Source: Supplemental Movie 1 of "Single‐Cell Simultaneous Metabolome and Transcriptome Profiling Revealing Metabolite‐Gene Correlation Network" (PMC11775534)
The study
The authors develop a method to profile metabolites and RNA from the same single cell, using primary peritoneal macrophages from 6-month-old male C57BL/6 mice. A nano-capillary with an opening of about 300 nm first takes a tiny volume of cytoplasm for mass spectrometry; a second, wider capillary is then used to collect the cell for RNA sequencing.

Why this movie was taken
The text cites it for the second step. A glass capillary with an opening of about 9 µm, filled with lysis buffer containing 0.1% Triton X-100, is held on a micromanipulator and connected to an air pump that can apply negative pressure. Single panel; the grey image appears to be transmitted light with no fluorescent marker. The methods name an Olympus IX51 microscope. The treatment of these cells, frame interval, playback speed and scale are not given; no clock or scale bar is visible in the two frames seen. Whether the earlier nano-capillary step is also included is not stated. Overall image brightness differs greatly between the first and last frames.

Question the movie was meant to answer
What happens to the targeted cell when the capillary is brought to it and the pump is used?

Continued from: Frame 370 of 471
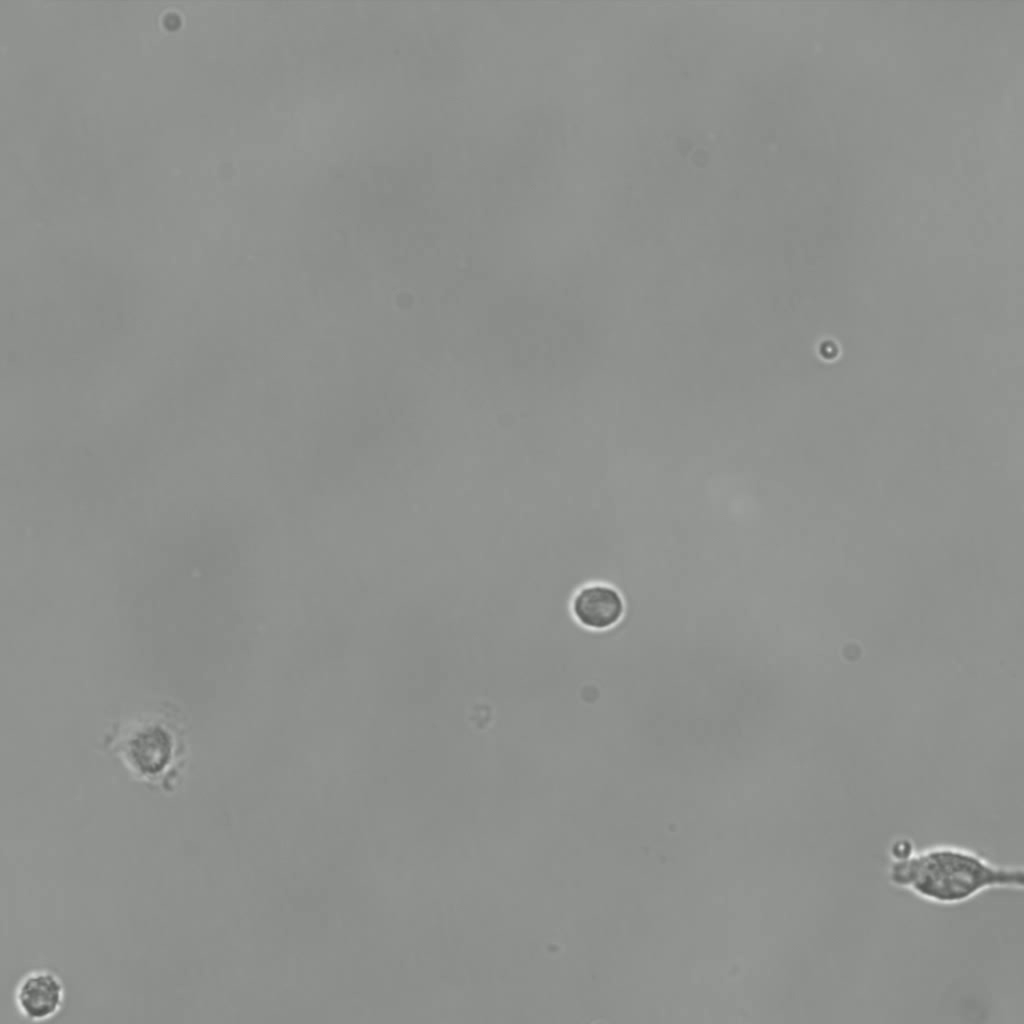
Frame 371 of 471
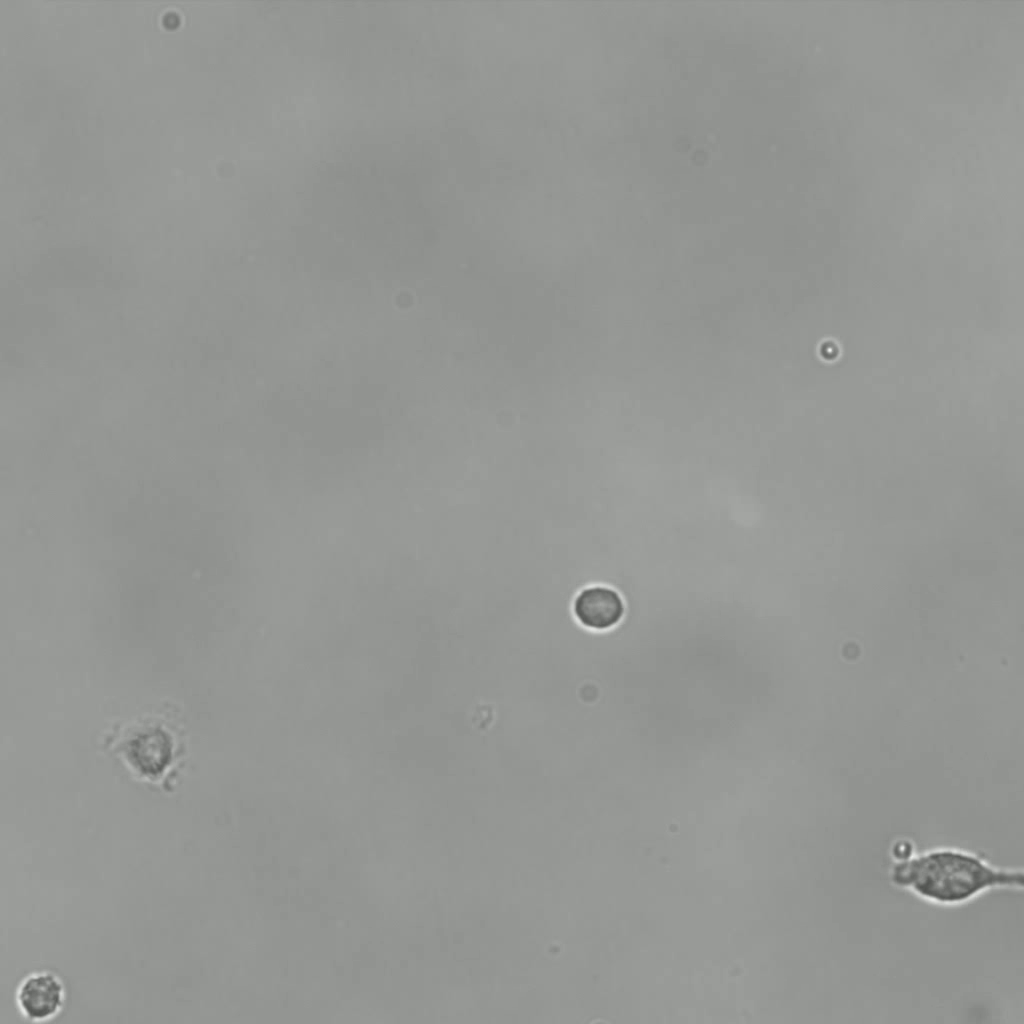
The remaining macrophages stay anchored with sharp borders, and the elongated cell keeps its granules and process, so there is still no swelling, detachment or Triton-like lysis. The field brightens as much again as in the previous step, all cells shift very slightly together, and their bright edges soften further. Seen against this frame, the previous one looks like an even mix of the images on either side of it. The movie is therefore probably joined here, and the two steps may span an unknown time. The neighbours' survival on both sides then covers at least this gap, but the shared change in their appearance reports imaging conditions, not physiology.

The faint pale patch takes a new shape and place at the same moment, which fits the change in imaging and says nothing about the cells. The vacated site shows no convincing remnant of the target, consistent with whole-cell removal, although very thin remnants would escape detection.

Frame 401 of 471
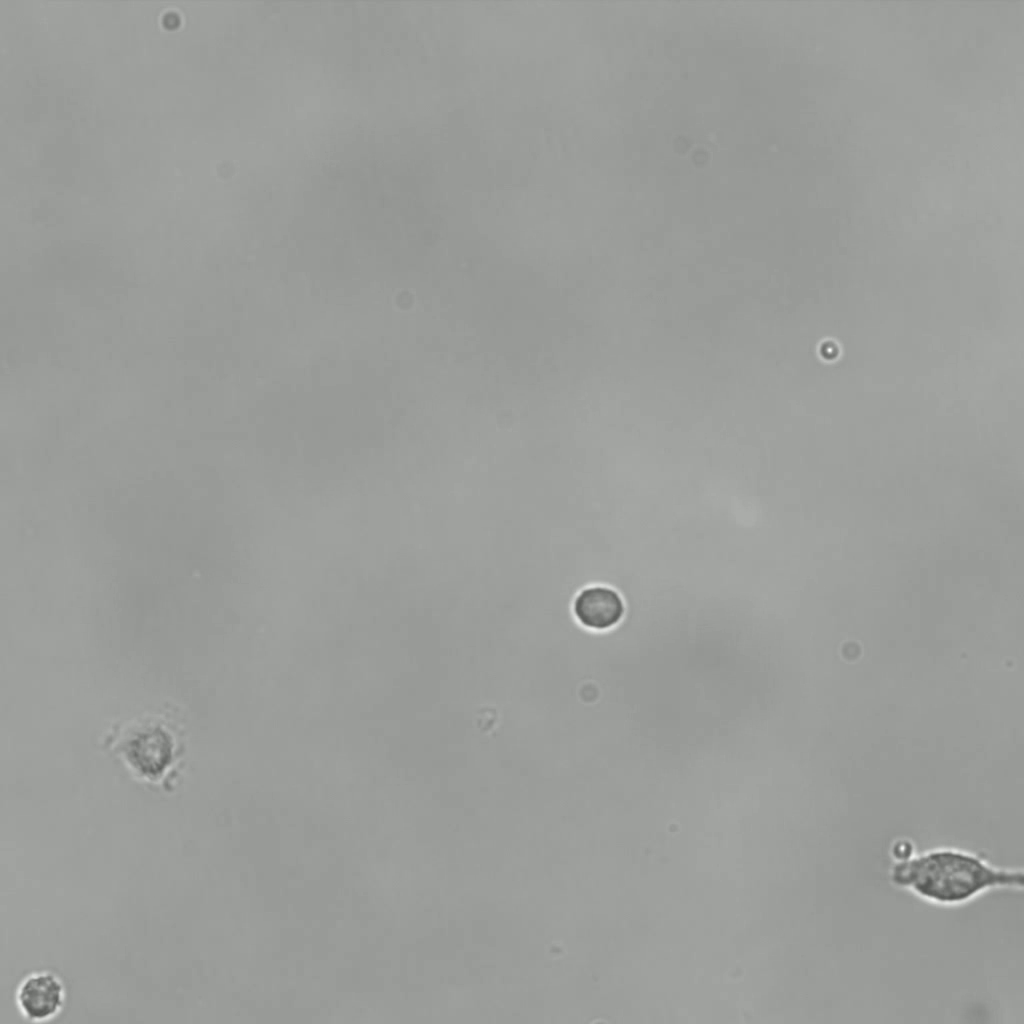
The remaining macrophages did not visibly change, so they stay anchored and intact after the capillary's departure. The rounded neighbour keeps its bright border, the spread cell its ruffled margin, and the elongated cell its granules, process and bleb-like body. With none of them swelling, newly blebbing or losing contrast over this longer interval, damaging Triton exposure becomes less likely, though small leaks or stress responses would not show. The loose particle pair jostles around one place, as Brownian motion of tethered or settled particles would allow. This shows that live time is passing while the cells hold still, and there is no sign of residual suction.

The faint pale patch now holds its position relative to the attached cells throughout. It lies about four cell widths from where the target was attached, so a fixed optical blemish is more likely than anything shed by that cell. No recognisable cell body or process remains at the vacated site, which still fits whole-cell removal.

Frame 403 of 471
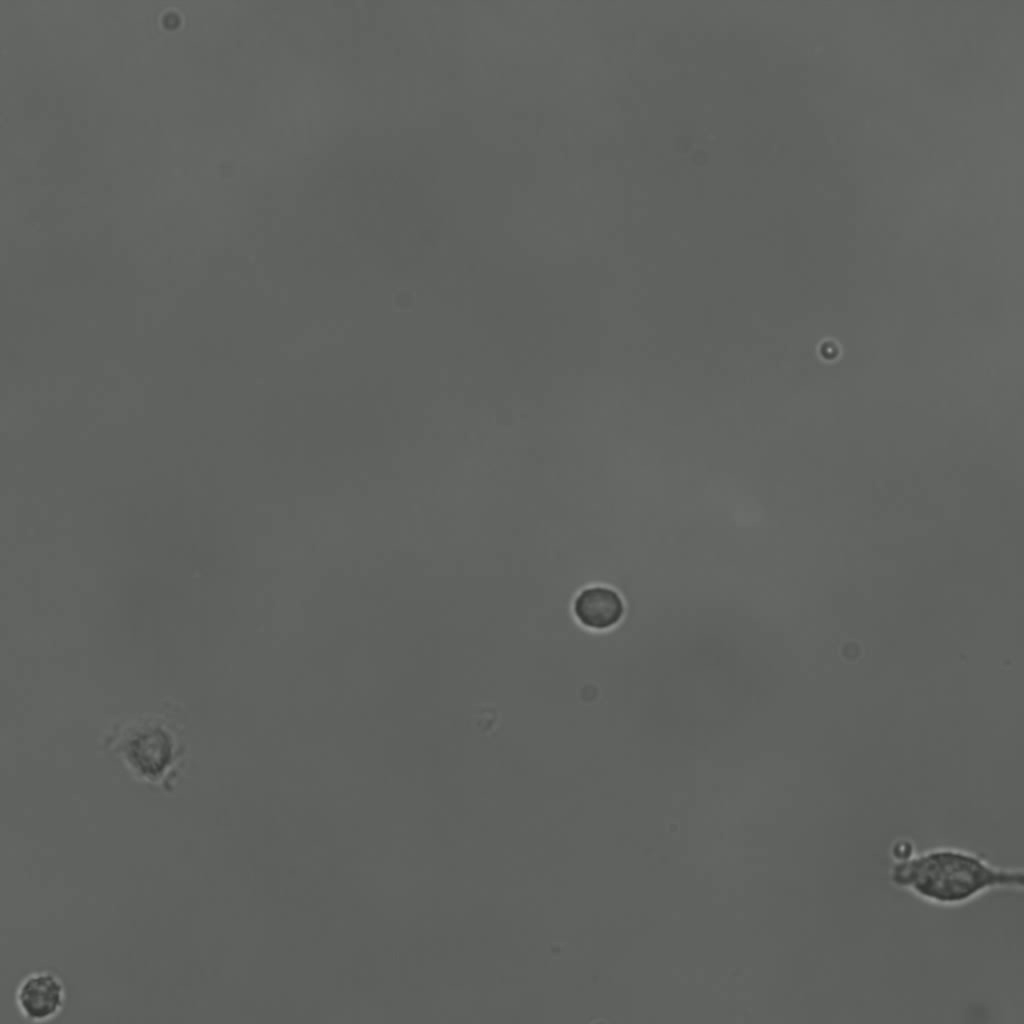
The remaining macrophages did not visibly change over these two frame steps. The rounded neighbour, the spread cell and the elongated cell with its process and bleb-like body all keep their places and outlines, so their adhesions and membranes still appear intact. The whole field darkens abruptly, cells and empty medium together, so the loss of light comes from the lamp, camera or a fade in the video and does not report lysis or a change in cell contents. The cells' contrast against the medium survives the dimming, whereas permeabilised cells would typically lose it individually. The rounded cell's slightly smoother interior is within the compression flicker.

The faint pale patch dims with everything else and stays in register with the cells, as a fixed optical blemish would; it lies too far from where the target was attached to be its footprint. The vacated site still shows no cell body or process, in keeping with whole-cell removal.

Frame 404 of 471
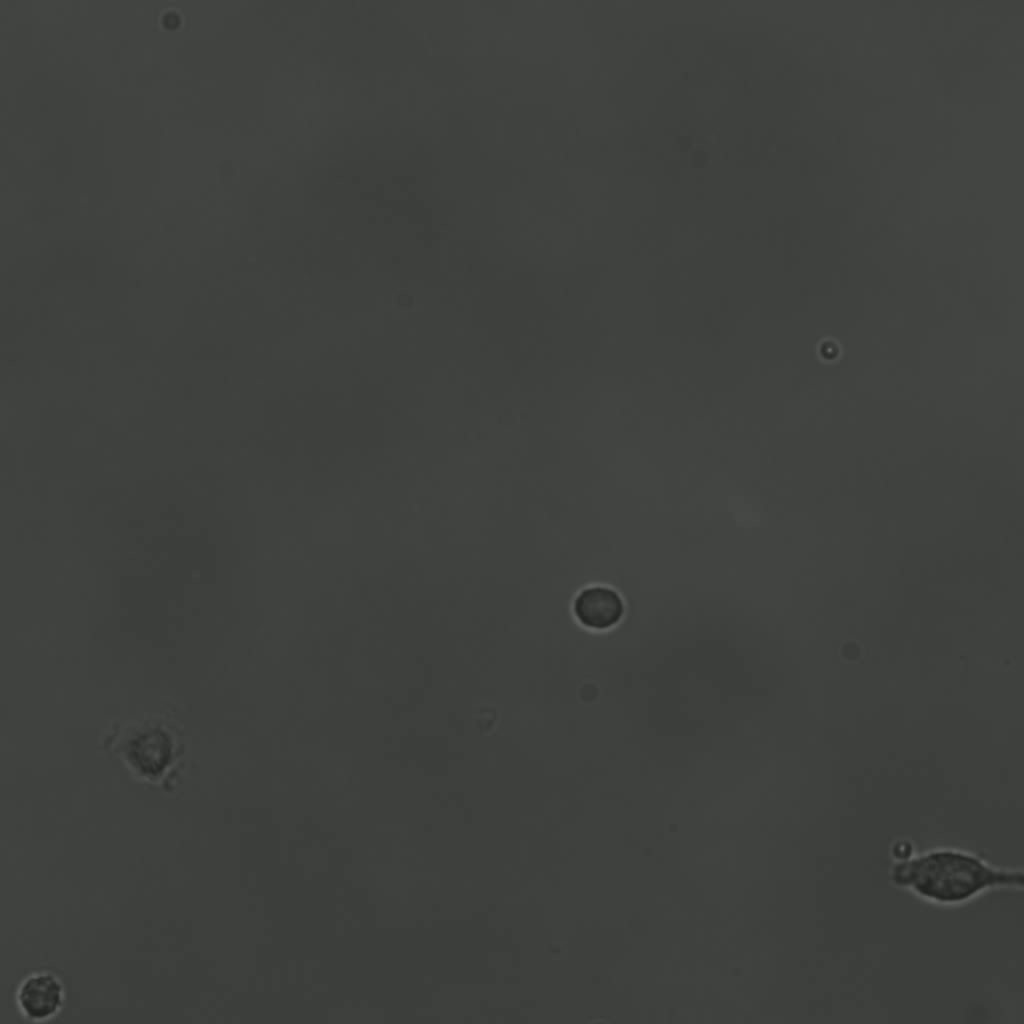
The remaining macrophages did not visibly change over this single frame step. The rounded neighbour, the spread cell and the elongated cell with its process and bleb-like body all keep their places and outlines, so their adhesions and membranes still appear intact. The field dims a second time, cells and empty medium alike, which strengthens the view that the light is being turned down or the video is fading out, and not that cells are losing contents. Once the brightness is matched, the rounded cell keeps its sharp border and the elongated cell its granules, with no sign of Triton-like lysis.

The faint pale patch stays in register with the cells but now looks blocky, so compression is shaping it; it lies away from the target's former place and says nothing about what that cell left behind. No cell body or process is visible at the vacated site, still consistent with whole-cell removal, but the dimming makes thin remnants or subtle injury even harder to detect.

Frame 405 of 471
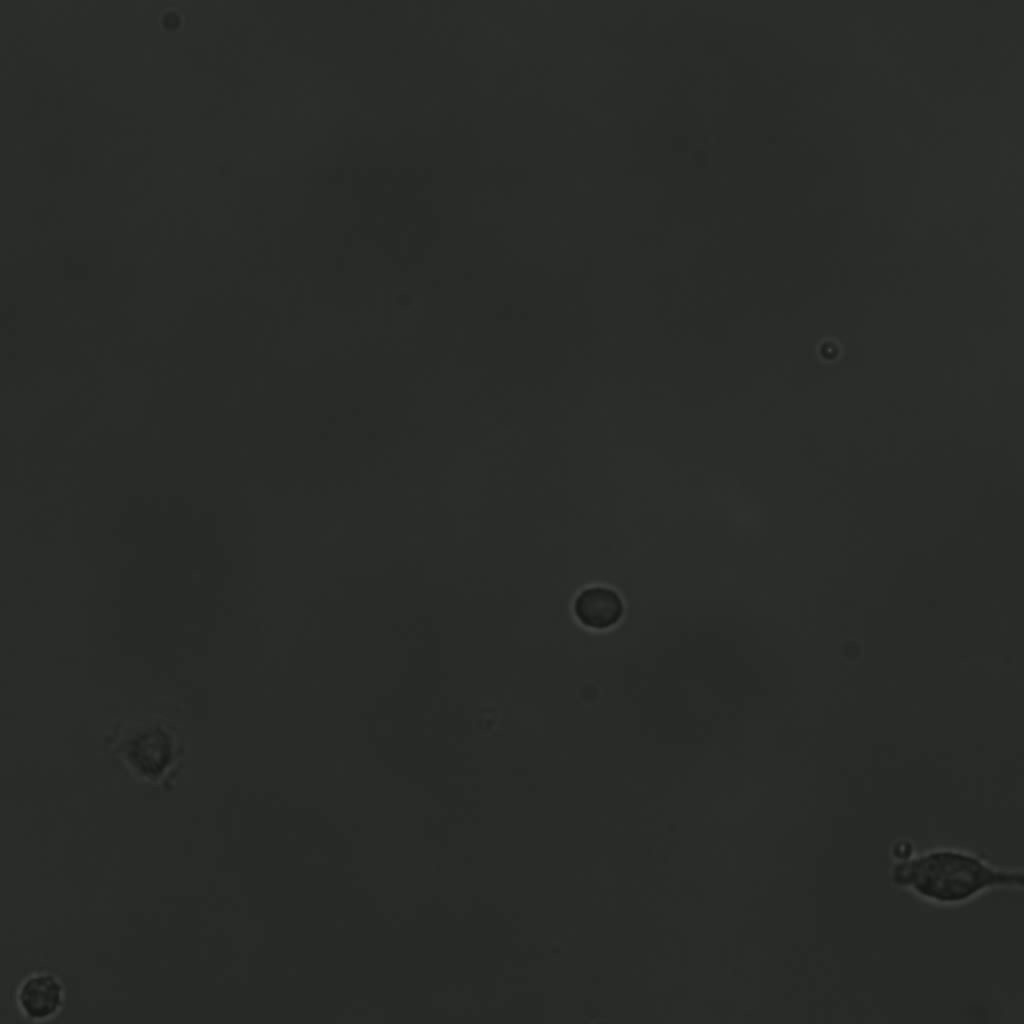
The remaining macrophages did not visibly change over this single frame step. The rounded neighbour keeps its sharp border, the spread cell its irregular margin, and the elongated cell its granules, process and bleb-like body, so their adhesions and membranes still appear intact. The field dims for a third step in a row, cells and empty medium together, which makes a steady fade or lamp turn-down still more likely than any loss of cell contents.

Blocky dark areas now spread through the empty medium, but these are coarse grey levels in a dim image, not lysate or material released by cells. The faint pale patch, which lies away from where the target was attached, nearly dissolves into the same blocks. The vacated site still shows no cell body or process, consistent with whole-cell removal, though thin remnants would now be undetectable.

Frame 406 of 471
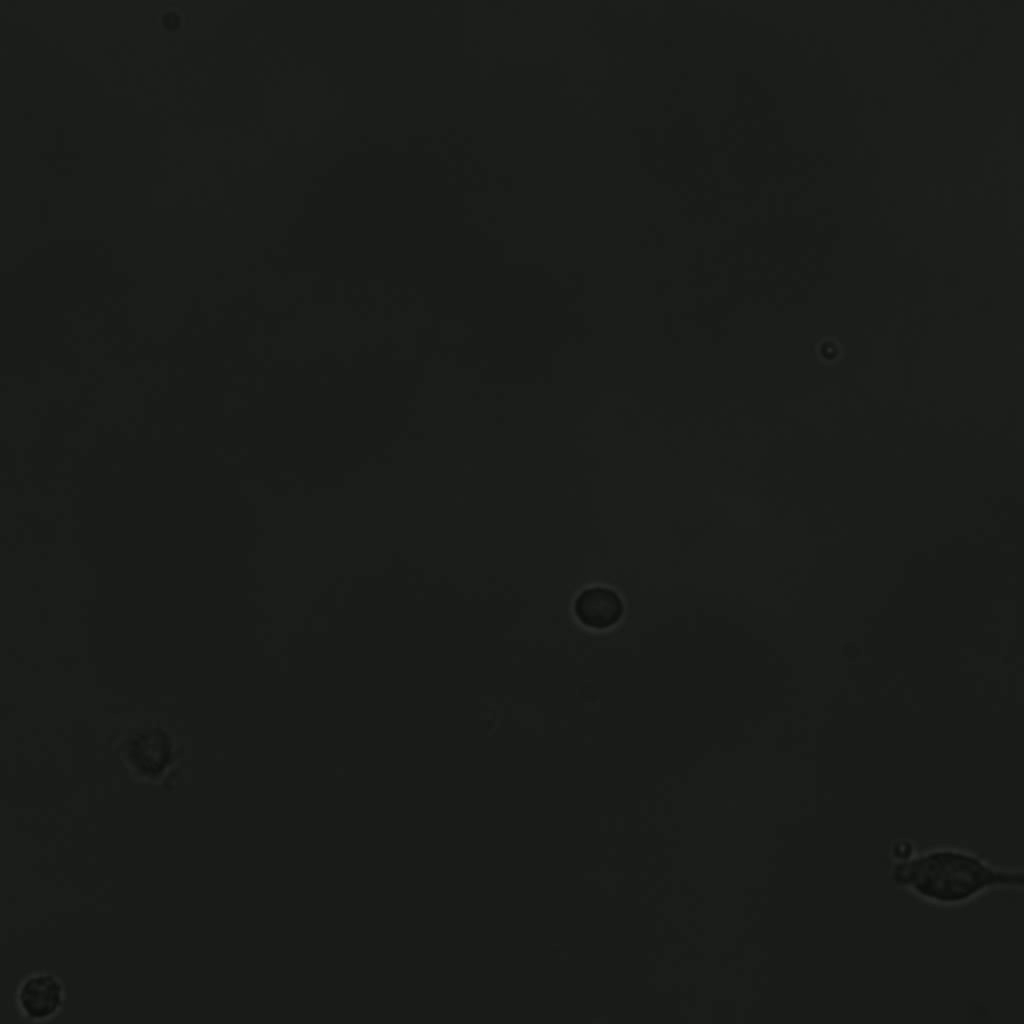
The remaining macrophages did not visibly change over this single frame step. The rounded neighbour keeps its sharp border and place, and the elongated cell keeps its granules, process and bleb-like body, so their membranes and adhesions still appear intact. The spread cell's thin, ruffled fringe is harder to see and its body looks smoother, which on its own could suggest that it is retracting its lamella or losing contents. Its centre has not moved or rounded up, though, and the faintest detail is being lost across the whole field as the image dims a fourth time, so the fade is the better explanation.

The vacated site still shows no cell body or process, which fits whole-cell removal. The image is now too dark and coarse to reveal thin remnants or subtle Triton injury, so the brighter frames before the fade remain the better evidence that the neighbours were spared.

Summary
An adherent macrophage keeps its shape with a membrane-backed actin cortex and holds its position through adhesions, usually integrin-based. Aspiration succeeds when the load deforms the cortex and exceeds the adhesion. At frame 1 the spindle-shaped target was intact beside the capillary. The mouth reached its shoulder by frame 90, came down between frames 91 and 142, was re-centred on the near end by frame 190 and settled onto it by about 221. Two loose specks crept toward the mouth until then and stopped together, so the cell probably sealed the opening. Through frame 302 the far process did not slip and the border stayed sharp, giving no sign of gross Triton lysis. From about frame 303 the body bulged into the mouth; the far process slipped from about 306 and was gone by 312, a last lump passed the rim near 316, and the tip was clear by 318. A free particle then sped toward the open mouth until about 336. The capillary lifted away at 347–351. Neighbours kept their outlines to about 401, across a probable join in the movie near frame 370. The dimming from about frame 402 affected the whole field and reports no cell response. Real times are unknown because no clock is shown.

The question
The targeted macrophage is pulled off the substrate and drawn into the capillary, apparently whole. The movie answers this clearly for visible uptake: frames 1–302 show the attached cell under a positioned capillary, frames 303–318 show its entry, and frames 350–401 show a vacated site with neighbours in place. It answers only partly what happens inside. Switching on the pump is not visible; suction is inferred from cell movement beside stationary glass and from particles drawn toward the mouth. The frames cannot show when the membrane dissolves, whether thin remnants stay behind, whether RNA is recovered, or whether cytoplasm had been sampled earlier.

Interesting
1. The cell as a plug. Specks drifted toward the mouth before contact, stalled for about 90 frames while it sat on the cell, and restarted as the cell went in. After capture one moved roughly ten times faster than before contact, allowing for distance. A weak inflow, a seal, then stronger suction would explain this; suction turned off and later on again would also fit. Moderate confidence in the sequence, low in the pump history. In another micropipette study, surface-attached cells were probed by raising the vacuum in steps until each came off (PMC4208850). Test with logged pressure, tracer beads and adhesion or actin reporters.

2. Selectivity. The rounded neighbour stayed put although a free particle at about the same distance was swept along, so it is probably attached. Suction flow falls steeply with distance and near the substrate, so this does not show firm adhesion. Moderate confidence. Test by aspirating rounded, spread and spindle cells at matched distance and pressure.

3. Mixed shapes. Spindle, spread and rounded cells coexist, one with a bleb-like body. Mouse peritoneum holds large macrophages with abundant cytoplasm and small ones that become polarised with dendrites in culture (PMC4437037), so shape may partly mark subset; activation, other peritoneal cells or dying cells are alternatives. Low confidence. Test with F4/80 and MHC-II levels, annexin V and shape-linked RNA profiles.

